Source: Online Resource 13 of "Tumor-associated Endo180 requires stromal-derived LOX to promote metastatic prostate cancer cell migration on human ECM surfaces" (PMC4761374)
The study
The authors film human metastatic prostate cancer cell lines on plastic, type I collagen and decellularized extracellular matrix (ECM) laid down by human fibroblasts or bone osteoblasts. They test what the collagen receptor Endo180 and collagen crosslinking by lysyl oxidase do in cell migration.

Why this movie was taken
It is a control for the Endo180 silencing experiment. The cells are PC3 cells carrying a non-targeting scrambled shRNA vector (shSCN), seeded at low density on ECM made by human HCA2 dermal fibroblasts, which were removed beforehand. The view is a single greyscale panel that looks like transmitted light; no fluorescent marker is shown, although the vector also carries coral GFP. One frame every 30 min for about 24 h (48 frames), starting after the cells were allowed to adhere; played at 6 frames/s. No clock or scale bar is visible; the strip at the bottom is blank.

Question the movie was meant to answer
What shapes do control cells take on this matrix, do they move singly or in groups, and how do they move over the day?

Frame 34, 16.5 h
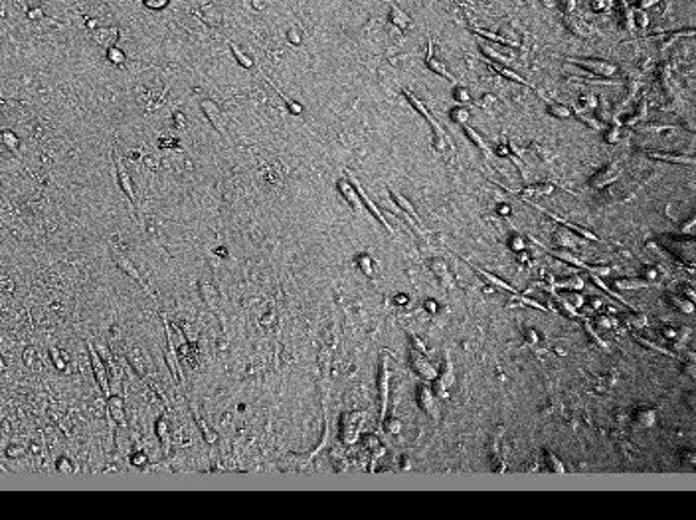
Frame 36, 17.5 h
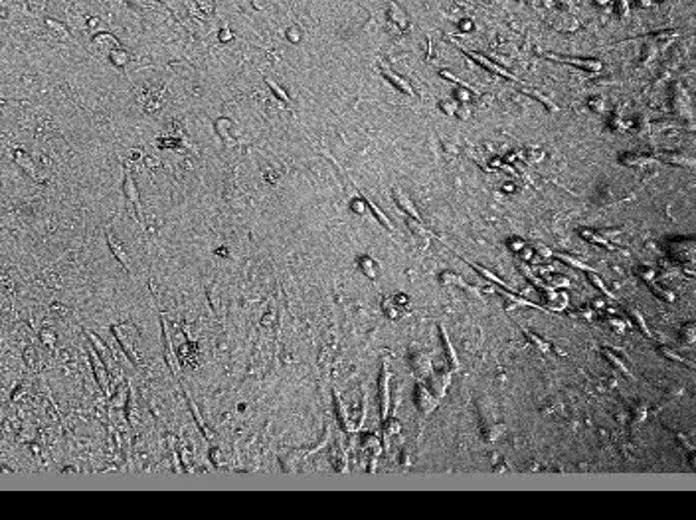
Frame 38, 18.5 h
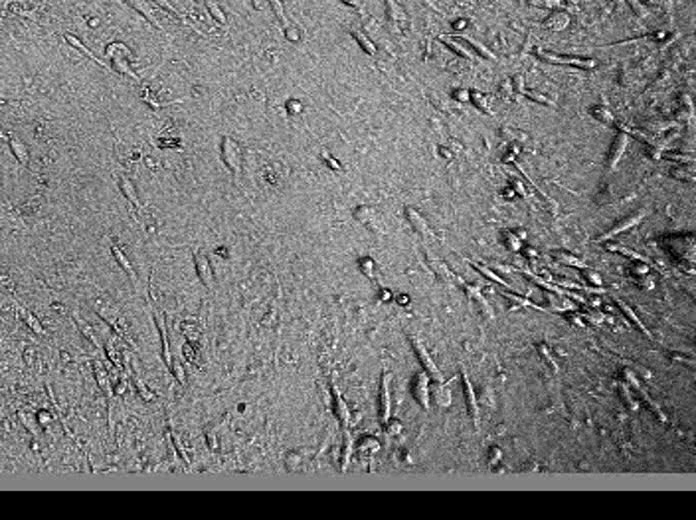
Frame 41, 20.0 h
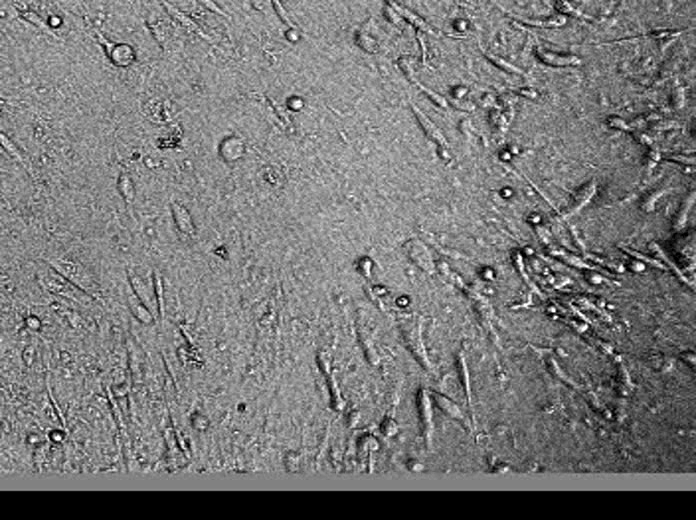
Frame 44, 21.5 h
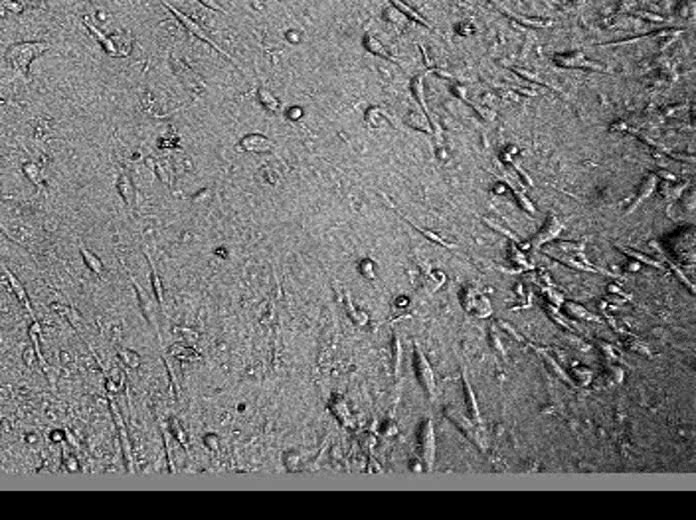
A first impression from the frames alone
A dark wedge appears among the dense cells and persists. Seen: a dark patch at the field edge beside dense spindles becomes noticeable late in the movie (hints around 14-17 h, clear by 18 h), takes a triangular outline by about 19-20 h and is still there at 23.5 h. Spindles lie close to its tip. The notes do not mention it. Inference: many cells pulling on the same aligned matrix may have folded, bundled or locally peeled it. Established: contractile cells can compact and detach fibrous matrices. Alternatives: a multilayered cell clump, drifting debris, or uneven illumination at the edge.

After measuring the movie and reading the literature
Dark wedge enters at the picture edge
In one of six films of prostate cancer cells on various surfaces, a dark triangular patch enters at the picture edge within about two hours and stays; one speck beside its tip shifts toward it as it arrives, which could mean a fold in the matrix or simply a large object lodging there.

What this film cannot show comes first: there is no focal series, matrix label, wider field or inhibitor, so neither the nature nor the cause of the wedge can be tested here, and the one extra control I could run weakened the case for matrix movement.

The dark wedge itself is real: one event, in 1 of 6 films. In the shSCN control on fibroblast matrix, the right edge at mid-height holds at 92.5 +/- 1.8 grey levels for 27 frames, drops to 57 by frame 31 and stays at 56.4 +/- 1.9, while control boxes do not step. It begins at frame 28 (13.5 h), five frames earlier than reported. Its tip enters from the edge, advances about 24 px in five frames and stops. Thin dark bars become a V-shaped rim around paler texture. Drift is below 0.6 px.

Does the surface move with it? One speck at the tip shifts 3, 4 and 6 px toward the wedge in frames 28, 29 and 30 and stays shifted. Texture beside it follows more slowly, by 3-4 px, and in one window partly returns. I asked how unusual this is. Across the field, 9 of 286 otherwise still marks moved 3 px or more in the same period, against 4 of 345 in an earlier epoch and 14 of 265 later. Near the wedge only 1 of 8 did so, and marks just above and below moved about 1 px the other way. The speck's timing is suggestive; it is a single mark.

A local fold or lift of the matrix (about 45%) and an object lodging at the edge, such as a clump, large cell or debris (about 46%), are therefore not separable. Illumination and optical spots are unlikely. The further claim that many cells pulled the aligned matrix is unsupported: dense spindles lie left of the tip, whereas the speck moved right, away from them.

None of five other films, including another shSCN film and two Endo180-silenced films, shows a comparable patch; a single event says nothing about Endo180. The source text found by search, and Figs 1, 2, 5 and 6, do not report folding; Fig. 5d uses the opening layout, before the wedge. Cell-driven matrix folding with displacement mapping is known in engineered tissue (PMC9915997). What would be new is only the setting, if a fold were confirmed. The result is a minor caution for 24 h migration assays.

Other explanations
1) Object that arrives from off-field and lodges (cell clump, large flat or dying cell, debris): about 46%. For: arrives at the edge with a defined outline; large cells do enter the right edge of the shSCN osteoblast film; such an object could drag or push one speck. Against: stationary for about 7 h and no cell-like shape change after frame 36, though debris could do this. Not separable without a focal series or wider field. 2) Uneven illumination, drift or focus change: about 4%. Against: control boxes unchanged, registration within 0.6 px, fixed marks remain visible. 3) Bubble or out-of-focus spot above the layer: about 5%. Such spots occur but are round and present from frame 1; this one is angular and appears late. The speck moving independently by chance is compatible with every rival (9 of 286 marks move as much).

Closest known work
Nearest opened: PMC9915997 (selected passages). Same: cell traction folds matrix into wrinkles, 30-min imaging and PIV of matrix displacement. Different: fibroblasts in thick layered engineered tissue, many wrinkles, cause tested; here one edge event on thin decellularized matrix under PC3 cells, cause untested. What is left as new is only the setting, and only if this is a fold. PMC9311603 (opened, selected passages): decellularized muscle sheet did not detach from its chamber when stretched; a contrast, no folding. Abstracts only: PMC11244807 (model of cell-induced densification bands) and PMC9010416 (cell forces wrinkle a purpose-made substrate); PMC9527313 (contractile forces of prostate cancer lines), a check.

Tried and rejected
Global shading, drift, focus change (rejected). Speck shift as decisive evidence of matrix movement: downgraded after the stationary-mark null, 9 of 286 marks moved 3 px or more field-wide. Field-wide displacement blocks: wedge block stands out only by low scatter. Leftward shift below the wedge (2-4 px, y 264-300) happened mainly before it, so it was not used as convergence. Windows at x600-622 lost correlation in frames 31-35 and were not used for timing. Landmark at (402,318) unreliable. Part of the other-movie output of the mark null was cut off, so only the main-film counts are used. Repeats in five other films: none.

